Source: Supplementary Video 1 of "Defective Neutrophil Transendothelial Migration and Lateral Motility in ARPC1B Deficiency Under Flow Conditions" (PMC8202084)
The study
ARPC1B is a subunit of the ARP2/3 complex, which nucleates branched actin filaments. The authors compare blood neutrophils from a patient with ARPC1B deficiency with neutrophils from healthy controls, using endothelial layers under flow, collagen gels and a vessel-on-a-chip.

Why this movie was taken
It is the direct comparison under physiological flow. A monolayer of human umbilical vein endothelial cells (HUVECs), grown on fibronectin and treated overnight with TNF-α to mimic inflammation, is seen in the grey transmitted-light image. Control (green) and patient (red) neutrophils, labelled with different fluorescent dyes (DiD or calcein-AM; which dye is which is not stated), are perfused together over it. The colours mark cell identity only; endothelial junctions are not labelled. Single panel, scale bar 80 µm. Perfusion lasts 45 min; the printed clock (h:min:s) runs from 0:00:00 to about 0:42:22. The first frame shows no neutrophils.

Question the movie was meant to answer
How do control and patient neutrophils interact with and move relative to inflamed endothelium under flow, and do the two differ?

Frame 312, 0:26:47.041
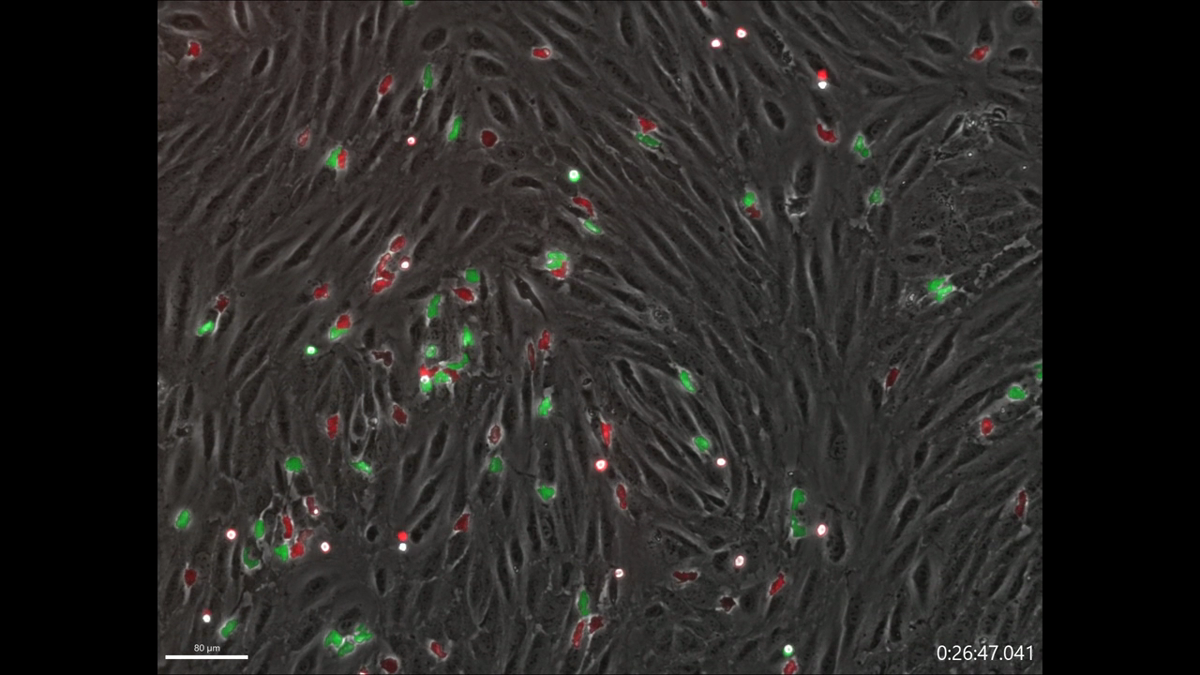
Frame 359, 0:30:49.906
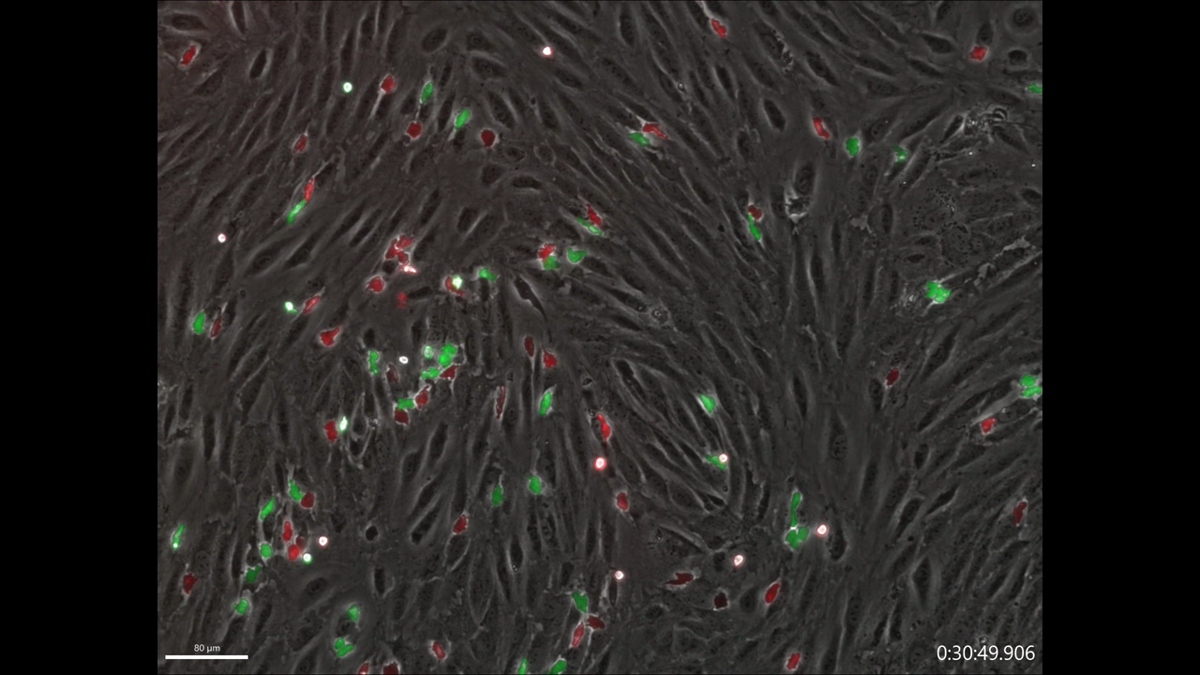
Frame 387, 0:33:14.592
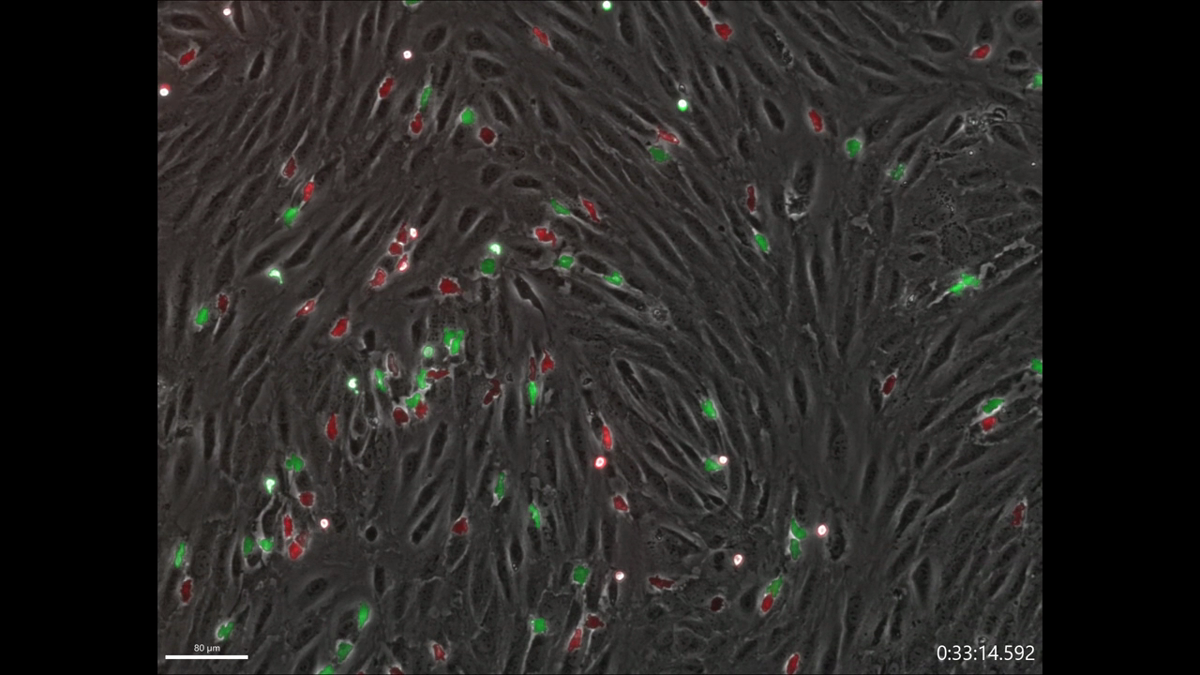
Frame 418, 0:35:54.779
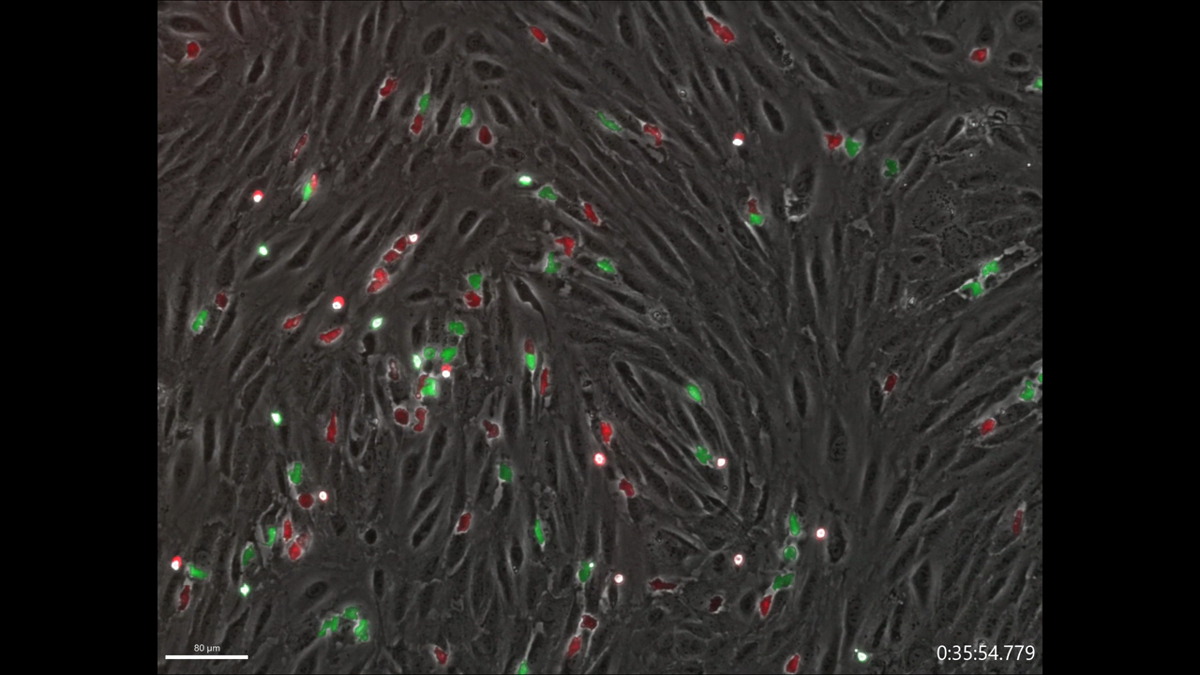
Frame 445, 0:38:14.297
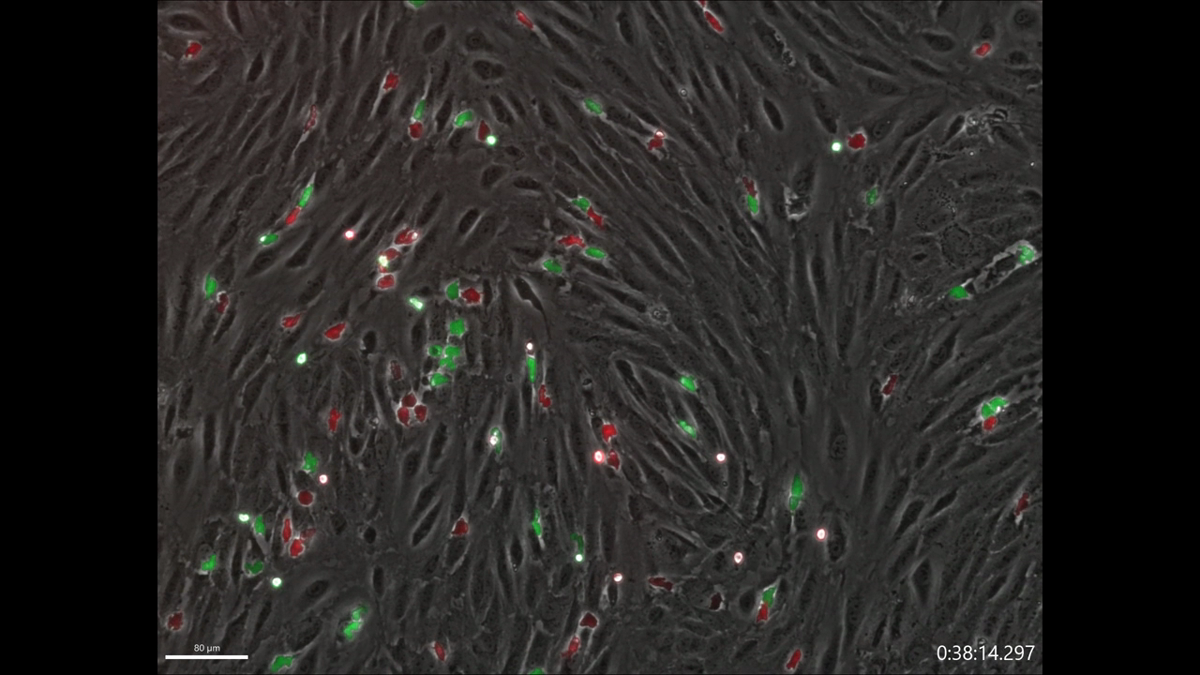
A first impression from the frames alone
After returning to a round, bright form, controls move off downstream but patient cells stay where they reappeared. Seen: several dark controls become compact and bright and then creep downstream, some for more than 100 µm in total. The patient cells that make the same change, one near the top edge and two right of centre, remain at or close to their sites, and the one near the top edge later begins to flatten again. Known: release from integrin adhesion needs turnover of the actin-linked contacts and contraction at the rear. Inference: ARPC1B may matter for leaving an exit site as well as for entering it, so patient cells may stay plugged in a pore or held by long-lived integrin contacts. This would separate a release defect from the known protrusion defect. The number of patient reversals is very small.

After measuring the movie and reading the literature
Re-emerged patient neutrophils stay put; controls crawl away
Late in one movie, six of six healthy neutrophils that popped back up from under the vessel-lining cells and could be followed for three minutes moved off with the flow, whereas three of three patient neutrophils that did the same moved 10 µm or less, as do most patient cells after arrest.

The proposed meaning, a separate defect in letting go of the exit site, cannot be tested here: there is no detachment force, active-integrin stain, junction label or depth, and no other movie has flowing endothelium.

What is seen is solid but small. Cells on top of the endothelium are bright and round; those beneath are dark and flat. I traced seven control cells from dark back to bright. Six of six followed for 3 min moved 16-71 µm downstream; the seventh moved 25 µm in under 2 min. Three patient cells made the same change and moved 0, 10 and -6 µm; the one near the top edge flattened again. Drift was at most 1.1 px. The difference gives p = 0.024 within one field. One control that brightened only partly stayed put.

Are patient cells immobile because they re-emerged, or because patient cells rarely crawl? Five patient cells were checked as landing bright and never going dark. Four of five barely moved late in the movie, one moved about 13 µm per 3 min, and they do not differ from the re-emerged three (p = 0.79). These five are selected for having stayed. In early arrested patient segments, not so selected, 37 of 50 moved 10 µm or less; three such cells in a row would be expected with chance 0.41. The paper reports in words that arrested patient cells hardly crawled. General poor crawling is therefore enough to explain the three patient cells, though three cells cannot show equality.

One measurement goes against the simple account. Controls moved further after re-emerging than early arrested controls did (median 42 v 18 µm, p = 0.005), and patient cells showed no such gain. The early sample drops fast tracks and controls that crossed within 3 min, so it may be too slow; a real change of state on return is not excluded. Also, two of three patient cells rounded up beside a passing control, and both have weak dye signal, so pushing or poor health may contribute. One round patient cell, seen only while bright, moved about 58 µm downstream.

An earlier comparison of mine (p = 0.94) is withdrawn because its group was contaminated.

The source text, both figures, both supplementary figures and all videos were opened; none mentions re-emergence. Return to the lumen followed by crawling is known in mice. This is a small new instance of a reported crawling defect. Comparing re-emerged with never-dark cells under rising shear would decide it.

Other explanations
1. Separate release defect (plugged pore or long-lived integrin contacts), about 12%. For: a tail-like line under the f442 cell; controls gain speed after re-emergence, patients do not; CD11b looks higher in the patient. Against: never-dark patient cells are also mostly immobile (4 of 5; 37 of 50 early segments <=10 µm); the f430 cell shifted 10-14 µm; static adhesion and CD11a normal. Force and active integrin untested.
2. Incomplete emergence, cell rounded but still partly below or wedged, about 13%. For: top-edge cell re-flattens in place; 2 of 3 rounded beside a control squeezing past, and a control later emerged almost where one stood. Against: all become as bright as apical cells. Untested: depth.
3. Poor health, about 8%, for at most 2 of 3. For: f430 cell among the dimmest red cells by eye (nearest-object value 0-4th percentile, but matched 16-28 px away); both late cells have weak red halos, about 2,700-2,800 v 4,300-13,900. Against: top-edge cell is of above-median red and spreads again.
4. Chance or site differences within one field, about 7%. Round patient track 34, seen only bright, moved about 58 µm downstream in roughly 3 min, so patient cells can move or be dragged.
Rejected for 7 traced controls: that they were new arrivals. Three other creepers (tracks 37, 56, 57) lack a proven dark origin and are not counted.

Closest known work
Nearest: PMC8202084 (source, opened): same cells, poor crawling after arrest and beneath endothelium. Left as new: three patient and seven control dark-to-bright reversals and their different displacement.
PMC4504024 (opened at one passage): a mouse neutrophil goes from the sub-endothelial space back into the lumen and crawls back into the circulation; no ARP2/3 comparison.
PMC10503216 (opened at passages): neutrophil crawling under flow before diapedesis, 50% with and 50% against flow in controls; no re-emergence in the passages read.
PMC3634075 (opened at passages): myosin II inhibition stops tail retraction in forward transmigration; not ARP2/3.
PMC10431918 (opened at one passage): CD31 and uropod detachment, forward direction.
PMC8284598 (abstract only): frequent reverse migration in aged mice.

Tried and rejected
Repeated frames and drift as cause. New arrivals as cause, rejected for seven controls. Red brightenings at f249 and f363 in the left chain as reversals: rejected, a fresh cell lands or the dark cell persists. My own p = 0.94 comparison, withdrawn because of a contaminated group; replaced by verified cells, p = 0.79. 'Controls only resume ordinary crawling': not upheld, they are faster than early arrested controls. Literature: eight searches found no ARP2/3 study of neutrophil movement after reverse migration; title and abstract only.

